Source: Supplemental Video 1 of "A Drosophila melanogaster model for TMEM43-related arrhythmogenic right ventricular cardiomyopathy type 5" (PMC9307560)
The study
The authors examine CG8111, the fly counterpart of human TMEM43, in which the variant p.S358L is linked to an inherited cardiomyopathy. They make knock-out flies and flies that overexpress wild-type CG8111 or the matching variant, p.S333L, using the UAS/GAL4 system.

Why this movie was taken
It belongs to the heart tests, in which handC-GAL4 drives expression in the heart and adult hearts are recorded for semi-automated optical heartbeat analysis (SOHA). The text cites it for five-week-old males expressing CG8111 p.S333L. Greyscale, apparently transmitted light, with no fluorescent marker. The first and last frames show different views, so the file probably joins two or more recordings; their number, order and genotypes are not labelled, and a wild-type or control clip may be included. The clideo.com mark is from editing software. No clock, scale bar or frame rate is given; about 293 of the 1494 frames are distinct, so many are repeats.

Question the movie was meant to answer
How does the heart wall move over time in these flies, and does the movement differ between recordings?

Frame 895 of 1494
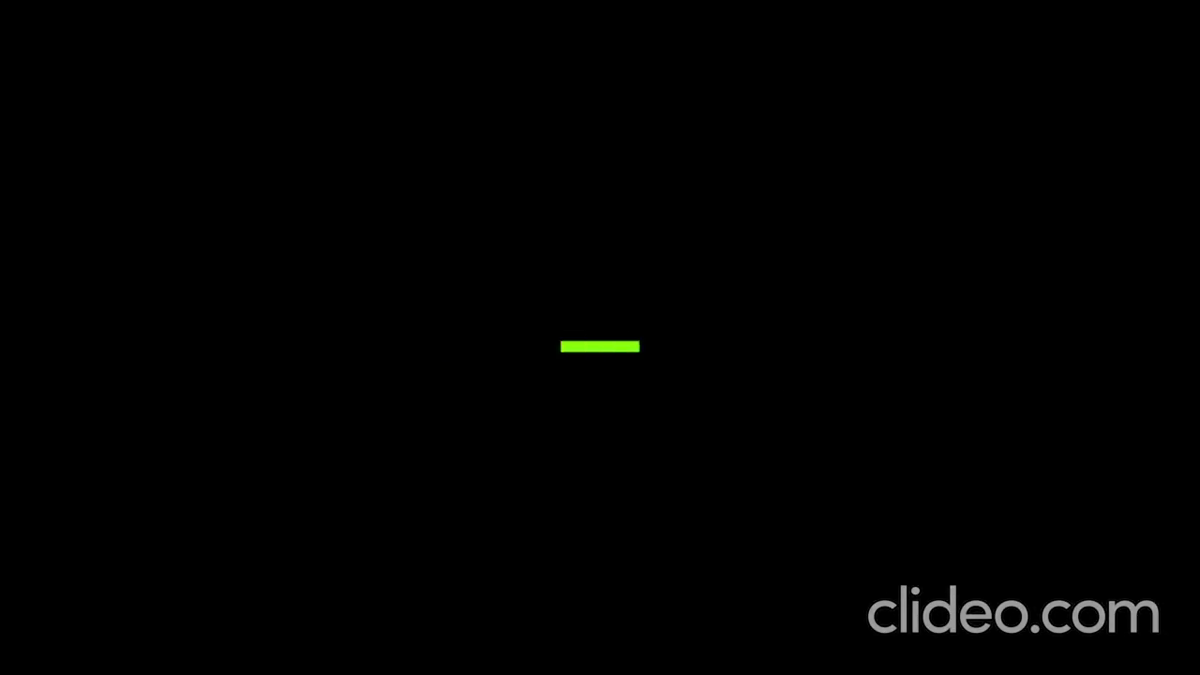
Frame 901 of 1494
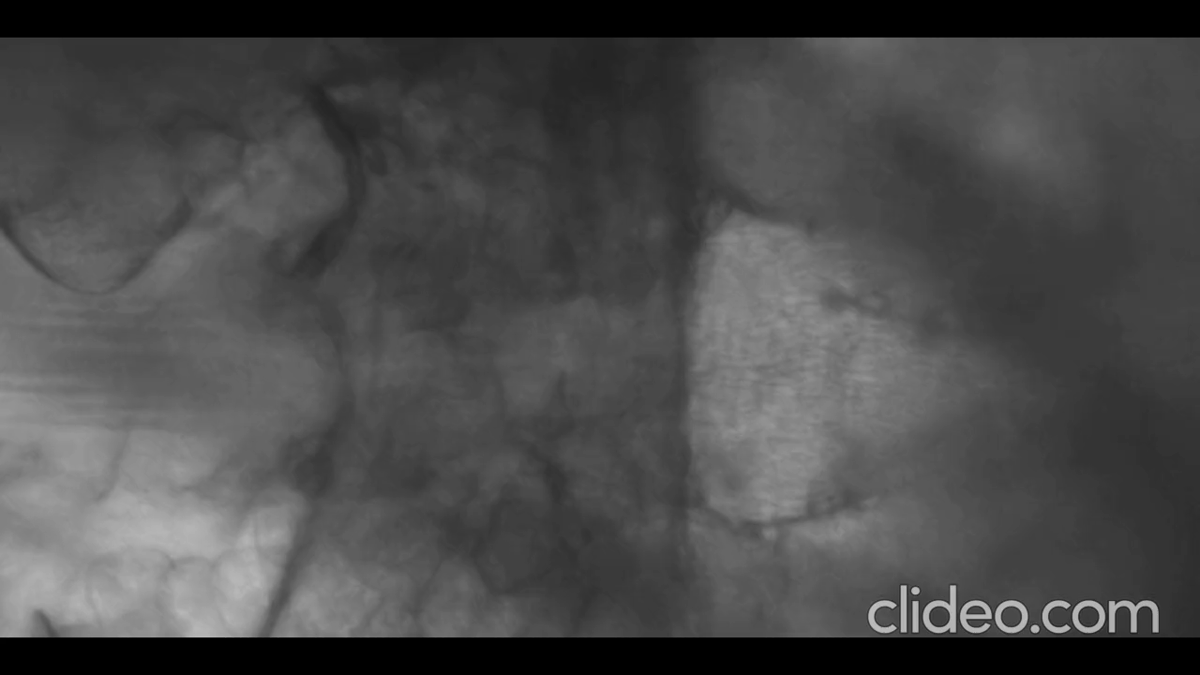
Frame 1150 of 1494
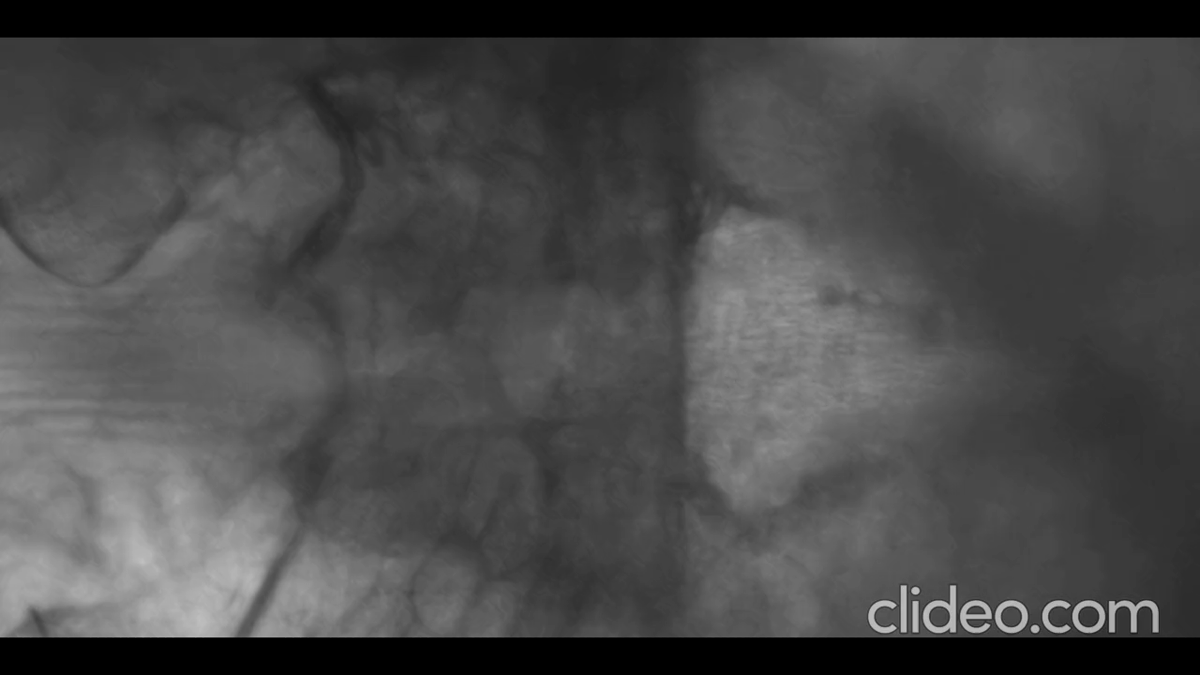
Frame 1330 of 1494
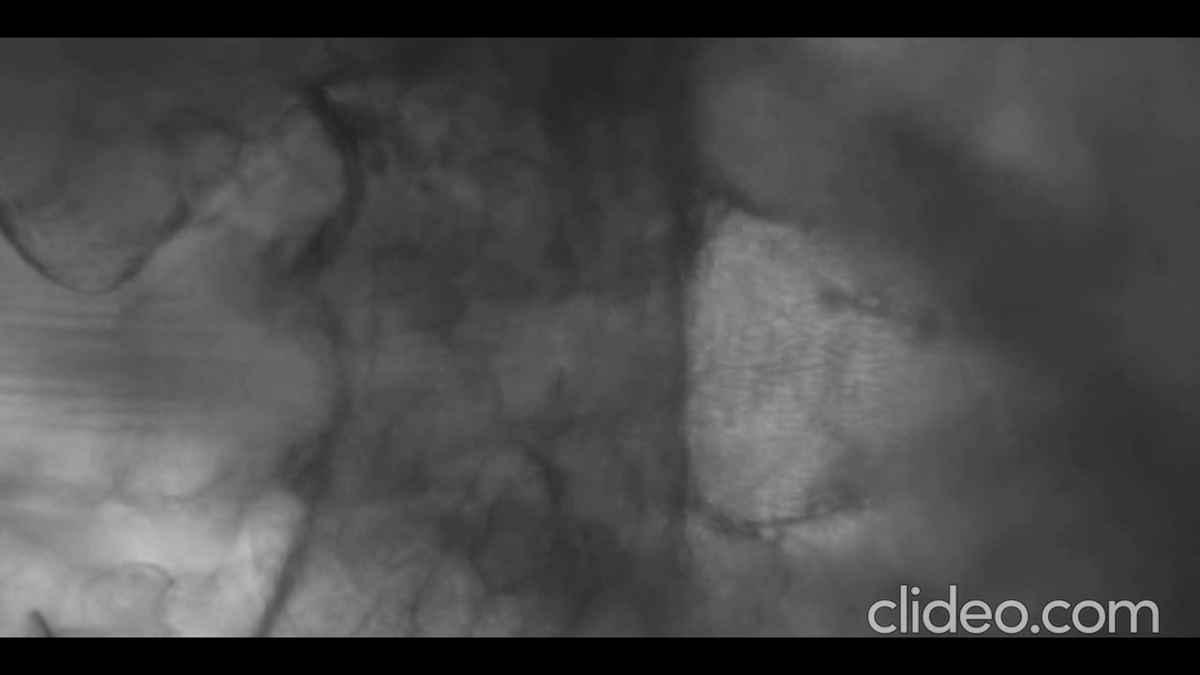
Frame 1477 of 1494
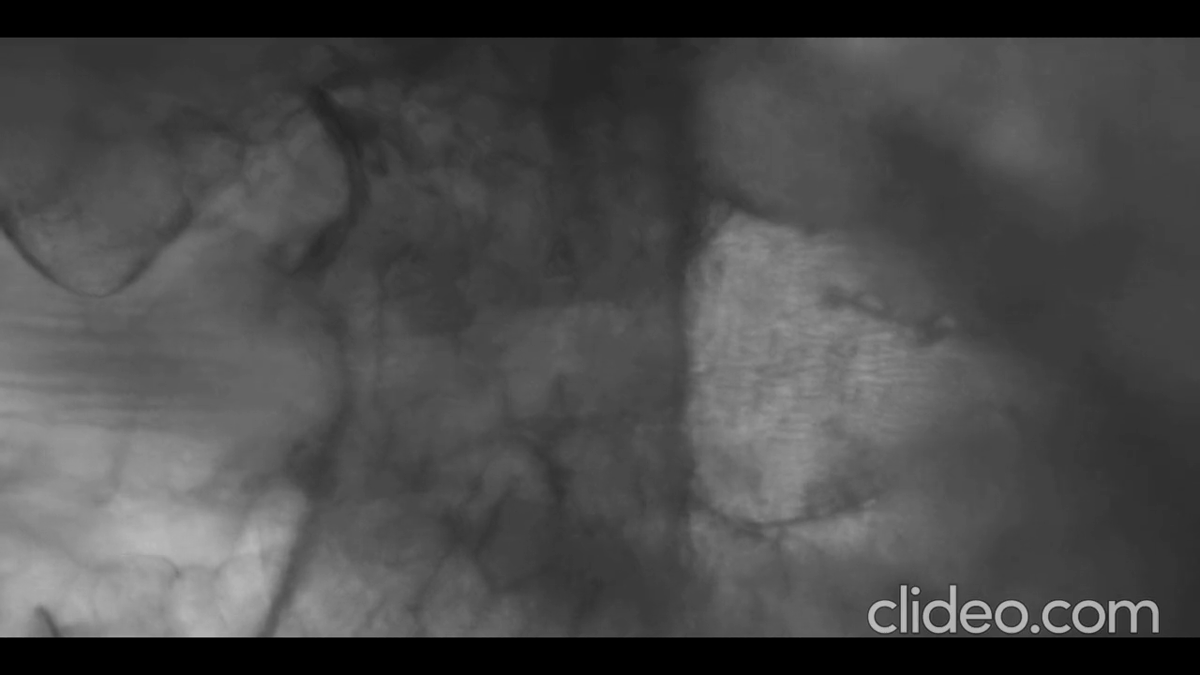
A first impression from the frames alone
Beats come in small groups, and the one long burst slows before it stops. From the noted beat times, beats fall into groups of 2, 2, 5 and 2, followed by one beat near the end. After the longest pause the intervals run about 18, 24, 30 and 27, then about 60. The first interval is the shortest in either fly, and later ones are longer, beyond the roughly 3-frame sampling step. Inference: a pacemaker recovers during rest, fires fast and runs down, for example through activity-dependent calcium, ATP or ion-pump effects. Classic Wenckebach block usually shortens output intervals before a dropped beat, so it fits less well. The gaps of 42 and 60 are close to twice a normal interval, so single dropped beats remain possible for those. There is only one long burst.

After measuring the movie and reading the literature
Mutant fly heart stalls; slowing burst is unproven
One mutant fly's heart does stop for several seconds and restart, but its single five-beat run is too short to show that bursts slow before they stop, and the paper's own figure almost certainly already shows part of this recording.

The test this claim needs, many bursts, cannot be run: there is one long burst in one mutant fly, and no other movie.

The clips are labelled handC > CG8111WT and handC > CG8111S333L, five-week-old males (a check and supplied frames). I timed 12 mutant contractions. The longest pause lasted 178 file frames; the intervals after it were 18.3, 22.1, 29.3 and 27.0, then 61. The first reader's numbers are right.

The slowing is weak. Four intervals with one inversion give p=0.17, and in the left region's onsets the first interval is not the shortest (p=0.375). Counting the closing pause is circular. The wild-type clip contains a stretch that slows slightly more (ratio 1.42 against 1.39), although only 1 of its 18 windows is as ordered. The grouping into 2, 2, 5, 2 and 1 relies on one 42-frame gap and on truncated end groups; against random omission p is 0.06-0.19 for most assumed periods, 0.04 for one. Evidence on what precedes a stop is split: 2 of 4 pauses follow longer than median intervals, but the longest follows a short one.

Mechanism is untested. In pauses the central heart window is nearly still (0.07-0.21 of a beat), which suits failed beat generation, or block outside the view. Against a simple generator failure, the left side begins first in 12 of 12 beats, mostly by less than the sampling step, and in one beat it moves separately about 6 frames early. Gaps are not clean multiples of a beat. Slow drift in the heart window leaves a mechanical influence possible.

The source paper reports arrests of several seconds and cites this video. Fig. 6b's S333L male trace very probably comes from this recording: its four intervals match the clip's last four within 0.7 frame, far better than the other seven consecutive windows, though the match loosens with reading error. Its scale bar gives about 22 file frames per second, so the longest pause is about 8 s. If so, the figure's opening pair is the tail of the five-beat run. Interval order is not analysed. Knock-out males show no heart difference (Fig. 3g).

The nearest outside result is the larval heart that restarts fast after mechanical arrest and then returns to its basal rate. Knock-in flies have normal heart rate and rhythm; ATP shortage has been proposed for this mutant but nothing here tests it.

What stands is one fly with intermittent arrest, already in the paper. The use-dependent slowing is unproven, and what would settle it is interval against beat number across many bursts in the untrimmed recordings.

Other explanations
(a) Pacemaker that recovers in rest and runs down (about 20%). For: shortest interval by centroid follows the longest pause; 2 of 4 pauses follow longer intervals. Against: 1 burst; the 178-frame stop followed a 19.9-frame interval; rest does not rank the next interval (42->19.9, 61->27.8, 178->18.3; 3 points).
(b) Exit or conduction block (about 15%). For: the left region begins first in 12 of 12 beats, though by less than the 3-frame sampling step in 11, and by 4 frames in the beat at 1218; 1 of 12 beats (1000) has a separate early movement on the left, 0.47 of the regional maximum at 994, falling before the main beat, so delayed or partial conduction is possible; TMEM43-S358L slows conduction in HL-1 cells. Against: in pauses the central window tiles reached only 0.07-0.21 of beat signal; up to 0.46 in one left-edge tile, 0.67 in a corner tile with almost no beat signal. Samples within 16 frames of a beat were left out of that test. Gaps are not clean multiples (42/25=1.7, 61/25=2.4). Block upstream of the field is not excluded.
(c) Mechanical or preparation-related pauses (about 5%). For: larval hearts stop under mechanical or osmotic stress. Against: reference tissue moved no more than 0.6 half-size pixels in diastole. But the heart window drifted 1.2 half-size pixels by the end of the longest pause, and the heart's lower edge shifted after frame 1275, so this is not excluded.
(d) Editing or codec artefact for the beats: very unlikely, as Fig. 6b shows matching timing.

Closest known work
Nearest: PMC9307560 (source, opened): very probably the same recording; reports arrests and irregularity. Left as new: only interval order within one run, which is not significant.
PMC2932686 (passages read): larval hearts stop in diastole under mechanical stress and restart with transiently raised rate before basal rhythm; same restart pattern, different trigger, stage and genotype.
PMC12618784 (passages read): same group; ER-mitochondria contacts and ATP undersupply, recalls reversible diastolic arrest; no interval run-down in the passages read.
PMC13133764 (passages read): knock-in males have normal heart rate and arrhythmicity.
PMC5459509 (passages read): sei and KCNQ hearts show bursts of action potentials within one event; these mutant beats are fully separated.
PMC4087024 (passages read): asystoles rise with age and with CaMKII inhibition.
PMC4208740 (passages read): TMEM43-S358L HL-1 cells beat slower and irregularly, with slower conduction.
PMC12965717 (passages read): reviews neural control of alternating beat direction; no burst slowing found.

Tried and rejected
Cannot be run: trend over many bursts, other flies, electrical recording. Integer-multiple test: not clean. Part-beats in pauses: none in the central window; one early left movement at 994 found within a beat approach. Drift: below one half-size pixel in reference tissue, but 1.2 in the heart window. Fig. 6b wild type against clip 1: no match, so no independent clock for clip 1. Rest against next interval: 3 points, not ordered. All 10 literature searches used (titles and abstracts only): no report of slowing within fly heart bursts found, which is not proof of absence.

